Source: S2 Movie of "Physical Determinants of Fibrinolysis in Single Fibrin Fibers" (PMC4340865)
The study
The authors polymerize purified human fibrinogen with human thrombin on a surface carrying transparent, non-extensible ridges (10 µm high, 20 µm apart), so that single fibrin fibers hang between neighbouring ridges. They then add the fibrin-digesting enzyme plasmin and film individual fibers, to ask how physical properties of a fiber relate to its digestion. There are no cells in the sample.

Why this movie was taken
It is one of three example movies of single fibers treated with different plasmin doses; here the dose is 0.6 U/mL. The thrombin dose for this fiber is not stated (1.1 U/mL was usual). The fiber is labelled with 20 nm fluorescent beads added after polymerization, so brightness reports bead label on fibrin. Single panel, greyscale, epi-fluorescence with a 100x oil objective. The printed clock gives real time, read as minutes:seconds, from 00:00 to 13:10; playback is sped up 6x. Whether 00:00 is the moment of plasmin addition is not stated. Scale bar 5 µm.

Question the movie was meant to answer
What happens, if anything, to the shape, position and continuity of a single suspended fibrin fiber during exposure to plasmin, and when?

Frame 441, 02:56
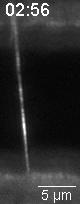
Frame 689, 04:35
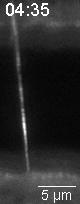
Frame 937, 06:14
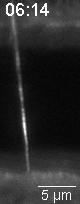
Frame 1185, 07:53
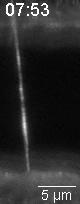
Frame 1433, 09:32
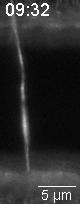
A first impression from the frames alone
Growing fluctuation may act as a passive tension gauge, with near-exponential loss of the last tension. Shown (measurements in the notes): frame-to-frame jitter rises from about 10 nm near 04:30 to 25 nm at 05:30, 40 nm at 06:10 and about 100 nm after 07:00, while the ridges stay still and the average shape is almost straight. Established: a thermally driven string has a mid-point variance inversely proportional to its tension. Inference: if the motion is thermal, tension falls about 100-fold in 2.5 minutes, and the points lie close to an exponential with an e-folding time near half a minute, not a straight line to zero. For a 20 µm string, 10 nm jitter corresponds to a few tenths of a nanonewton and 100 nm to a few piconewtons. The 3-5 nm noise floor would therefore hide anything above roughly 2 nN. The quiet first three to four minutes may already include loss of most of the built-in tension, so the start of jitter would mark the last part of the decay, not the start of cutting. A first-order decay would fit independent loss of load-bearing links better than a threshold collapse.

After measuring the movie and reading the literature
Fiber trembling grows as digestion loosens it
In all three filmed fibrin fibers exposed to plasmin, sideways trembling grew at least tenfold, starting before clear sagging, which fits a string losing its tension; but the force values and the exponential decay proposed by the first reader are not established.

Some questions could not be tested: there is no plasmin-free movie, no tracer beads, no fiber at known tension, and the exposure time is not given. What follows separates what is seen from what is inferred.

A fibrin fiber hung between ridges is born stretched. Under plasmin some fibers go slack instead of being cut. Does sideways trembling report how that stretch is lost?

The trembling is seen in 3 of 3 fibers. Here, mid-span jitter rises from 3 nm early to 10-14 nm just after 4:00, 42 nm at 6:05 and 104 nm at 7:05, while ridge jitter does not rise. The rise begins earlier than the lead says and is not a step. The other two fibers show the same growth. In all three it starts before clear bowing.

That it is thermal is inferred. The motion is largest at mid-span, mostly uncorrelated between frames, and contains a second shape that uniform flow should not give. Against this, some windows show correlated modes or heavy tails, S1 has mild positive and S3 negative frame-to-frame correlation, and the third shape is often twice what the model gives. Flow is therefore less likely, not excluded.

The lead's forces do not hold as stated. It assumed snapshots; most mode ratios lie nearer a string averaged over a long exposure. With an assumed 0.2 s exposure, 10 nm means about 12 pN rather than 200 pN, 3 nm about 40 pN rather than 2 nN, and the rise is about a 12-fold loss of tension rather than 100-fold. Line width, which should have confirmed this blur, was inconclusive. The idea that most tension is lost unseen before the jitter starts remains an inference.

The exponential is not established: it is robust in 0 of 3 fibers. In this movie it wins over the whole rise but ties or loses from 4:00; S1 and S3 change winner with the floor or the assumed exposure. Independent loss of links is allowed, not shown. The paper's models plot free length against percent lysis, not time.

The source paper already names thermal vacillations and lost tension, and neurite work already reads tension from string fluctuations. What remains new is the measured time course in three digesting fibers: a modest quantification of a known effect. Short-exposure films of undigested fibers at known tension would settle the calibration.

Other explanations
- Flow or vibration acting on a fiber that becomes more compliant (15%). For: it also grows as tension falls; some windows are correlated in time or between modes. Against: uniform forcing gives almost no mode 2 and 3/1 near 0.0014 (theory), unlike the data; ridges are still. No tracer beads, so not excluded. Tension would still be falling, but the thermal calibration would fail.
- Focus drift or tracking noise (3%). Against: ridge jitter is flat, high modes stay small, width does not follow jitter.
- Bending softening rather than tension loss: possible after about 7:00; not excluded.
- Exponential versus linear tension loss: unresolved; robust exponential in 0 of 3 fibers. S2 from 2:00: exponential plus floor better by 33 (snapshot) or 12.5 (0.2 s) in -2lnL; from 4:00: tie, or linear better by 5. S1: exponential plus floor better by 12-14, but without a floor linear with V~1/T wins by 12 AIC. S3: exponential by 8 (snapshot), linear by 4 (0.2 s).
- Step collapse: rejected for S2 only; not tested in S1 or S3.

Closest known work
- PMC4340865 (source, opened): nearest. Same movies and same qualitative reading, thermal motion as a sign of lost tension. Left as new: the measured time course before visible slack, in 3 fibers.
- PMC6043779 (opened, passages): neurite axial tension from thermal fluctuations with a string-plus-bending model. Same gauge; differs in material, bandwidth and no enzyme digestion.
- PMC10081780 (opened, passages): bead-labelled fibrin fibers elongate and lose inherent tension under plasmin; about 23% prestrain cited; bead dose changes the outcome. Tension scored by eye in the passages read.
- PMC11703044 (opened, passages): model of fiber cleavage under tension; no tension decay in the passages read.
- PMC2925882 (search result only): strain protects collagen from its enzyme.

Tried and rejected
- Ridge motion as the source: ridge jitter is flat.
- Repeated frames: none among kept frames.
- Step onset in S2: rejected.
- Snapshot thermal string: disfavoured by mode ratios in 3 of 3 fibers, not excluded, because PCA and end positions bias the ratios.
- Exponential versus linear: not decided.
- Line width as an independent check of motion blur: inconclusive because of focus.
- Dose scaling: one fiber per dose, so untestable.
- Failed pieces: the S1 tracking stopped with an error after 3:00 and the last S2 window gave an invalid value; neither was used.

